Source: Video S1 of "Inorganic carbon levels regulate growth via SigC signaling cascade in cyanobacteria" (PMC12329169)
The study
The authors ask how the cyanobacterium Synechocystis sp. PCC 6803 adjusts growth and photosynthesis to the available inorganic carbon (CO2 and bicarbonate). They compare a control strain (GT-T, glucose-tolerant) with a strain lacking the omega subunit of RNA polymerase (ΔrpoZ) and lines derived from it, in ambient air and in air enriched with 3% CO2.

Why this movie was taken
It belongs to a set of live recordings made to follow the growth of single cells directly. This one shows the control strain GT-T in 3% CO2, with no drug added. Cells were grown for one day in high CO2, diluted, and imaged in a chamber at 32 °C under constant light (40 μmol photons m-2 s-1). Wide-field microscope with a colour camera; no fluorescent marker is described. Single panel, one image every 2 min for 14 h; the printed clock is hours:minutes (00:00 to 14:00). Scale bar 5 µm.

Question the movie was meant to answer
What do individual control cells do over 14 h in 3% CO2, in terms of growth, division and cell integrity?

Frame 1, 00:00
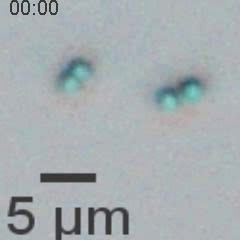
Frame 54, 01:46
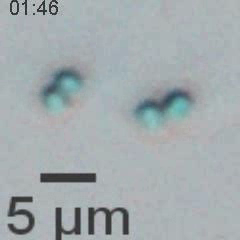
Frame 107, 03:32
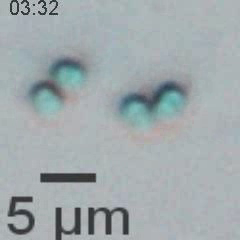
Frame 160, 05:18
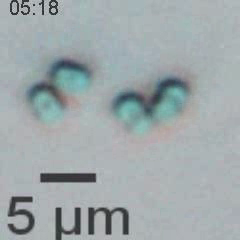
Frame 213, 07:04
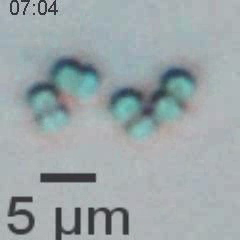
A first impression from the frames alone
Cells in later rounds appear larger at the same or an earlier division stage. Notes: the right doublet spans about 4.3 µm at 00:00 with a deep cleft and the far-right doublet about 5.8 µm at 14:00 with a shallower cleft. Pigmented area rose about fourfold while visible lobes tripled. Inference: mass growth may outpace division after dilution into the chamber, shifting cells to a larger size. This would break simple size homeostasis over two cycles. Hidden axial divisions and thickening dark rims could inflate the effect.

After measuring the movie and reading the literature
Some bacteria get modestly bigger over one division
In 3% CO2, the one starting pair of cyanobacterial cells lying flat enough to measure gave four descendants that were larger after one round of division (about 10-45% more per lobe by the less rim-sensitive measures), but a thickening dark rim exaggerates this, pair length at equal cleft depth hardly changed, and a further rise in the next round is not established.

The claim is that descendants in this high-CO2 control movie are larger than their ancestors at the same or an earlier stage of division. The deciding tests cannot be run: there are no z-stacks, no size before transfer and no repeat movie. What remains rests on two founding doublets, of which one lies flat from the start.

Four small lobes become eight by about 7-8 h, and a third round begins after about 10 h. Absorbing area rises about 6.6-fold in 14 h, but a dark oblique rim takes a growing share of it, 0.37 to 0.58, while the background darkens. Outer outlines therefore overstate cell size.

For the flat right-hand doublet, pigment area per lobe rises from 3.4 to 4.4-4.9 µm2 over one round, integrated pigment rises by 11-32%, and the rim-including measure by 38-71%. Four of four second-round lobes there are wider than the founders. Three of three pairs with a shallower cleft are already as long as the founding pair was with a deeper one. So a modest increase in this lineage is likely.

Other measurements go against it. At equal cleft depth, two of two second-round pairs are about as long as the founding pair, 4.3-4.75 against 4.57 µm. The left lineage shows no area rise once it lies flat. Sister spacing is the same at frames 1 and 205. The one third-round pair measured by length is longer than second-round pairs at one cleft depth but not at another. The headline 4.3 against 5.8 µm mixes two stages.

Of two other movies measured, neither repeats it cleanly: in air, area per lobe falls although pigment per lobe rises; in a suppressor strain in 3% CO2 the measures disagree. Published stills of the control strain in 3% CO2, probably another field, do show larger later lobes (by eye).

The simplest reading is that small founders, freshly diluted, grow faster than they divide for about one cycle. Cause is untested. It would be expected: Synechocystis fits an adder, is larger when it grows faster, and bacteria after an upshift put growth ahead of division. Optical inflation remains the main rival, at about 30%.

The paper reports faster division; I found no size measurement in the passages searched, though Fig. 5b shows the trend. This is at most a weak new instance of known behaviour, not a break of size homeostasis.

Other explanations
1. Mostly optical (rim growth, oblique shading, colour fringe, focus drift): about 30%. For: rim share 0.37 to 0.58; the rim-including measure gives the largest effect; length at equal cleft depth hardly changes. Against: half-maximum pigment area still rises x1.30-1.44 before most of the late darkening. Not separable without z-stacks.
2. Stage mismatch or tilt: about 12% as the main cause, and it certainly inflates the headline example (cleft depths 0.55 and 0.72). The left doublet is tilted until about frame 70. Against: the right doublet is flat from the start and 4 of 4 of its descendants are wider.
3. Sustained loss of size homeostasis: about 3%. Second- and third-round lengths overlap, and the second measured third-round pair is no wider apart than the founders.
4. Hidden stacked cells: a contributor after about 11-12 h at right centre, too late to explain frames 190-215.

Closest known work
Nearest: PMC5310064 (passages read). Same species, single-cell lineages; number and volume rise together, and size control fits an adder. That small-born cells then drift upward is my inference from the adder. It differs in steady growth with mean generation time 16.9 h. What is left as new is only a possible one-cycle size rise after dilution in 3% CO2, seen in one clear lineage.
PMC6391073 (passages read): same species; diameter 1.96 to 2.19 µm and volume 3.97 to 5.49 µm3 as growth rate rises. Steady states, not lineages.
PMC10163005 (passages read): after a nutrient upshift bacteria put biomass ahead of division and added volume overshoots. E. coli data and a model.
PMC13126801 (passages read): Synechocystis cell size and genome copies rise with growth rate; flow cytometry.
PMC8009875 (abstract only): size and shape change when stationary bacteria are diluted into fresh medium.

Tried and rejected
Total thresholded area as a size measure: the dark rim grows. Integrated red-minus-green pigment: noisy early; the related integrated pigment also rises per lobe in the air control. Single-frame pair widths: spoiled by neighbouring cells; replaced by registered medians over up to 13 frames, still noisy where cells touch and in the third round. Sister spacing alone: depends on stage. S5 size: not measured, because cells leave the field and exposure jumps late. S4 per-lobe area: measures disagree in direction.

